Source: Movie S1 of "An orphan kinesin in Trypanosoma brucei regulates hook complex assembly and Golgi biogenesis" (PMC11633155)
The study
The authors study KIN-G, a kinesin of the parasite T. brucei that had not been characterised before, in procyclic (insect) form cells and as a purified protein.

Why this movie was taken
It is an in vitro microtubule gliding assay; no cells are filmed. Wild-type His-tagged KIN-G, made in bacteria, is attached to the cover glass of a flow chamber, and microtubules made from porcine brain tubulin are added with 1 mM ATP. The motor itself is not labelled. The microtubules are polarity-marked: green is the HiLyte 488-labelled seed, marking the minus end; red is rhodamine-labelled tubulin added to the seed. NEM-treated tubulin was included to block growth from minus ends, which it does nearly but not always completely. In this assay a motor fixed to the glass pushes a microtubule in the direction opposite to the motor's own travel along it. Single view, confocal microscope; the methods say images were taken every 5 s. No clock or scale bar is seen in the frames shown.

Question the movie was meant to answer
Do the microtubules move over KIN-G with ATP, and if so, which end leads?

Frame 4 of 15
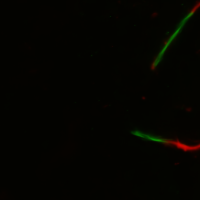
KIN-G motors, fixed to the glass and unseen because they carry no label, are the engine of this cell-free system. In other kinesins, cycles of ATP binding and hydrolysis drive the motor head to step along the tubulin lattice. With KIN-G held still, any stepping should instead push the microtubule the opposite way. A plus-end-directed motor would therefore drive microtubules with the minus end leading, and a minus-end-directed motor with the plus end leading.

Two filaments lie on the surface. The lower one has clear polarity: its seed, marking the minus end, faces open glass, while the rhodamine-tubulin extension, grown from the plus end, runs out of the field. The upper one carries rhodamine tubulin at both ends of its seed. The short cap is probably minus-end growth that escaped the NEM-tubulin block, and the segment leaving the field is probably the plus end, but its full length is hidden, so this polarity is less certain. The lower seed looks split into strands and its extension is thick and uneven, so this may be a small bundle of aligned microtubules rather than a single one.

Both are already gliding. The field was empty in the first frame, and each filament has since entered, the lower one seed tip first and the upper one short cap first. The lower tip has moved onto open glass by about three-quarters of its seed's length every 5 s, the direction expected if KIN-G steps toward the plus end.

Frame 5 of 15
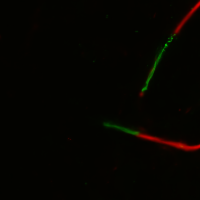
KIN-G is driving both filaments across the glass with the minus end leading, as expected if the fixed motors step toward the plus end. On the lower filament, the seed tip and the seed-extension junction advance by about the same distance while seed length hardly changes, so the polymer is sliding rather than growing at its tip. More rhodamine-tubulin extension enters behind it, and the bend near the field edge stays roughly in place as the filament threads through, as if surface motors were guiding it along its track.

The upper filament moves a similar distance along its own axis, short cap first. The different headings argue against stage drift or bulk flow. Its trailing rhodamine segment now far exceeds the cap, strengthening the plus-end assignment. The upper seed looks beaded and kinked, but its span is preserved, so lateral wobble during scanning is likelier than breakage. ATP dependence remains untested without a no-ATP comparison.

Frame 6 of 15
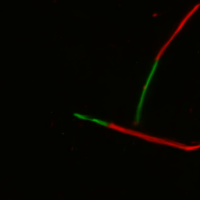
KIN-G motors keep pushing both filaments minus end first, and at nearly the same speed. On each, the seed-extension junction moves along the filament about as far as the leading end, with seed length nearly constant, so the whole polymer is again being transported. The lower filament covers about as much ground as in the last interval. Equal speeds despite different headings fit a pace set by the motors' stepping rate. In kinesin-1 gliding, likewise, speed did not track the number of bound motors (PMC6510761). Neither filament's full length is in view, though, so an effect of length or drag is not tested here.

The upper seed is now smooth and continuous, which supports wobble over breakage. Its cap still leads, but the front of the seed is dim and has veered toward the lower filament, probably because a tip not yet held by motors swings until the next one catches it. Behind the lower seed, the extension appears as parallel strands while its bend stays in place, strengthening the case for a small bundle following a motor-held track. The upper tip is close to this extension, but contact is not visible.

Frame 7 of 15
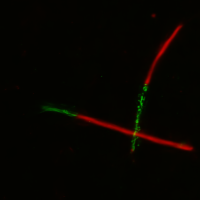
KIN-G carries the upper microtubule across the lower one's extension without stalling either, and both still lead with the minus end. The upper filament's capped tip has emerged beyond the crossing, its body following the path the tip took. The lower filament keeps its heading and pace, so motors on the glass evidently hold and push each filament well enough to get past the obstacle; which one passes on top cannot be seen.

Both trailing ends are now in view. The upper rhodamine-tubulin extension is many times longer than the leading cap, which makes its plus-end assignment much firmer. The lower filament's tail has almost cleared the bend, leaving the extension nearly straight.

Over this interval the upper filament advanced about a fifth less than the lower. Drag at the crossing is one possible cause, but the upper filament also varied in pace before reaching it, so the link is weak. Its seed looks beaded again but keeps its length and moves as a unit, so motion during imaging remains likelier than breakage. The lower seed's blurred, strand-like front fits a wobbling tip or a loosely splayed bundle.

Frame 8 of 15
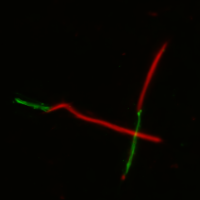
KIN-G keeps pushing both filaments minus end first, but the lower one has buckled behind its seed. Its tail advanced slightly farther than its seed-extension junction, and the extension bows sideways off its former straight path while its contour length hardly changes. This fits compression: motors along the rear keep pushing while the front is briefly held back, perhaps by a weakly active motor or a snag, and the slack escapes where few motors pin the polymer. A swing of a loosely held stretch could also contribute. The bend is well away from the crossing, so the upper filament is not an obvious cause.

The upper filament's cap and seed junction advance together, its seed still sliding across the other's extension. Its pace is about the same as in the last interval, and the two filaments are now closer in speed mainly because the front of the lower one slowed. The upper filament has therefore not sped up while still on the crossing, so a small drag there is neither shown nor excluded. Its seed looks continuous again, further evidence against breakage.

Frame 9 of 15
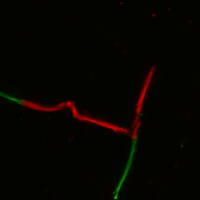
KIN-G keeps transporting both filaments minus end first at closely matched pace, and the lower one now threads through its bend instead of carrying it along. The apex stays almost fixed on the glass while the seed-extension junction advances and a different stretch of extension occupies it. The polymer ahead follows the path the seed took, so motors probably pin it on either side. The kink has sharpened, but contour length is roughly unchanged. The tail advances about as far as the junction or slightly farther, so continued rear compression is possible; its frayed end makes this uncertain. Frame 8's buckle therefore did not simply relax: it now acts as a bend in the motor-held track.

The upper seed has cleared the other filament, with its length preserved and its junction now at the crossing, where the lower tail is just leaving. Its extension looks split there, from either wobble during scanning or loosely bundled microtubules. The lower seed tip and upper cap are out of view, so direction now rests on the junctions and tails.

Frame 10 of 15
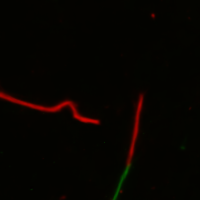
KIN-G has now carried the two filaments clear of each other, and both plus-end tails still trail, consistent with plus-end-directed stepping by the fixed motors. The lower tail has slid well away from the crossing without pulling the upper filament along, so any contact there was not a lasting cross-link. The upper tail and seed-extension junction advance together, keeping the extension's length. The two tails cover roughly similar distances, the lower perhaps slightly more, though its earlier frayed end limits that comparison.

The lower bend keeps almost the same shape while new polymer passes through it, strengthening the case for a motor-held track over a kink built into the lattice. The upper seed likewise follows its leading end's earlier path.

The lower tail now ends bluntly and the upper extension looks single. That favours wobble during scanning over lasting fraying, although softer focus could hide strands, so my small-bundle idea is weaker but still open.

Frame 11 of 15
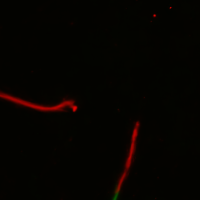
KIN-G is still driving both filaments with their plus-end tails trailing, and the lower one has now drawn most of its tail through the bend. Measured along that curved track, its end travels about as far as the upper filament's tail, so the bend does not noticeably slow it. The upper tail and seed-extension junction again advance together, and its extension now curves where the seed curved before, as expected if motors along the track guide it.

The lower tail now looks broken up, with a bright end piece, a blurred apex and a faint spur on the inner side of the bend. With little polymer left behind the bend, few motors probably hold the end, so its stored bending could make it swing while the scan is under way. A splayed bundle could look similar. The upper extension is uneven again too, so its single appearance in frame 10 was weaker evidence against bundling than I suggested. Neither shows clear breakage.

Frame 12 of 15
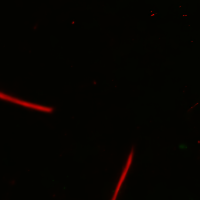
KIN-G has drawn the lower filament's tail through its bend, and the tail now lies on the gentle track just ahead of where the bend rose. Its last stretches occupied the bend during the previous intervals and are now nearly straight, so motors and the load on the filament were probably holding the bend; a permanent kink in the lattice would have travelled with it. Whether the end sprang free or simply followed the track out cannot be told, since the old path was itself almost flat where the tail now lies. The end is single and blunt, with no piece left on the glass. That favours a loosely held tail swinging during the scan in frame 11 over breakage or a widely splayed bundle, though tightly aligned microtubules would look the same.

Both plus-end tails still trail and cover similar distances, so losing the bend brought no obvious change in pace. The upper extension is smooth again, with a faint tapering end, perhaps a tip lifted slightly off the surface or moving. Its seed has left the field, so polarity now rests on earlier frames. The thin, dim filament newly visible at the far edge may be a small microtubule, but its polarity and motion are unknown.

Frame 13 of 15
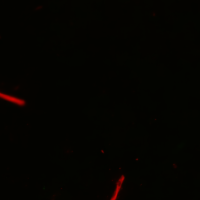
KIN-G keeps sliding both filaments off the field along the tracks they already occupied, with the plus-end tails still trailing by the polarity read earlier. The two tails cover broadly similar distances, close to the previous interval's, so the motors show no sign of slowing as these filaments leave. The formerly bent tail stays straight and blunt, further evidence that the bend was imposed by motors and load and not built into the lattice.

The other filament's tail, tapered and faint before, now ends brightly, so the fading was probably a lifted or moving tip and not lost tubulin. Just ahead of that end, the extension appears as two strands enclosing a small gap and rejoining. A loosely held tail moving during the scan could produce this, but a small bundle bowing apart fits well, so bundling regains some weight.

The thin filament at the far edge is no longer visible. It may have drifted off or left focus, so it cannot be counted as a third gliding microtubule.

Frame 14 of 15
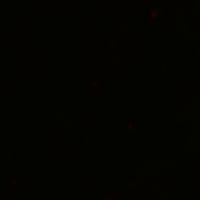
KIN-G has most likely carried both filaments out of the field along their existing tracks. The two tails had roughly equal lengths still in view, about as much as one interval of gliding at their recent pace, and both are gone one interval later. Very faint rhodamine signal remains at the field edge where each filament was crossing. It could be blur from tails just outside, though specks could look the same.

Detachment or depolymerization during the interval cannot be strictly excluded, but both filaments vanishing together just as they were due to leave makes gliding the simpler reading. A particle stuck to the glass is still visible at its old place. It is dim and somewhat spread, so focus may have shifted slightly, but it looked similarly soft in frame 8 while both filaments were plain, so a small focus change would not hide them. No rhodamine-tubulin fragment marks either track, so neither filament visibly broke or left a piece stuck to motors.

The exit gives only a minimum distance, so speed cannot be measured here. The bundle question stays open, and no new microtubule has clearly landed to test direction again.

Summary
KIN-G motors fixed to the glass use ATP to push microtubules over the surface. Assuming frame 1 is time zero and images are 5 s apart, the field is empty at first, and two polarity-marked filaments enter from frame 2 (5 s), already gliding with the minus end leading. Their seed-extension junctions advance with the filaments while seed and extension lengths hardly change, so this is transport, not growth. One filament crosses the other by frame 7 (30 s) without stalling. From frame 8 (35 s) the longer extension buckles, then threads through a bend that stays nearly fixed on the glass; its tail has passed the bend and lies nearly straight by frame 12 (55 s). Both tails follow to the field edge and are gone by frame 14 (65 s), most likely by gliding out; no filament is in view at frame 15. Pace stays broadly similar throughout, usually about three-quarters to one length of the shorter seed per 5 s. The filaments are similar in total length, so this movie cannot say whether length affects speed.

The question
The movie answers both parts fairly clearly for these two filaments: microtubules move over KIN-G with ATP, and the minus end leads, so KIN-G is a plus-end-directed motor, as later papers also describe it (PMC13544905). Frames 2-7 give the best evidence: one filament leads with its seed tip, its long rhodamine-tubulin extension trailing. The other leads with a short rhodamine cap, but frame 7 shows its much longer extension trailing; reading that as the plus end is likely but less direct. Different headings, and a particle on the glass that stays in place, argue against drift or flow. This movie has no control of its own. In the paper's companion movies, microtubules glide over wild-type KIN-G with ATP but stay in place with AMP-PNP, or over the G266A mutant with ATP, which supports a need for ATP hydrolysis and an intact motor. Without a scale bar there is no absolute speed.

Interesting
1. A bend held in place (frames 8-12). New polymer passes through the bend, and stretches that have left it lie nearly straight. Motors probably pin the track while rear motors push against a front snag. I am fairly sure the bend is not built into the lattice, but unsure of the snag. Labelled KIN-G at several surface densities, imaged faster, would test this.

2. Crossing without stalling or lasting linkage (frames 7-10). Surface motors apparently overcome any contact. I am confident of passage, but one crossing cannot exclude weak cross-linking or a little drag. Many crossings in an optical trap, with and without free KIN-G, would measure contact forces.

3. Strand-like seeds and extensions (frames 4, 7, 9, 13). These could be small parallel bundles or single filaments wobbling during scanning. Single sharp seed-extension junctions argue against independently grown bundled filaments. The two filaments are also similarly bright per length, so neither stands out as a multiple of the other. Confidence in bundling is low. Fast TIRF with intensity calibration, or electron microscopy, would decide.

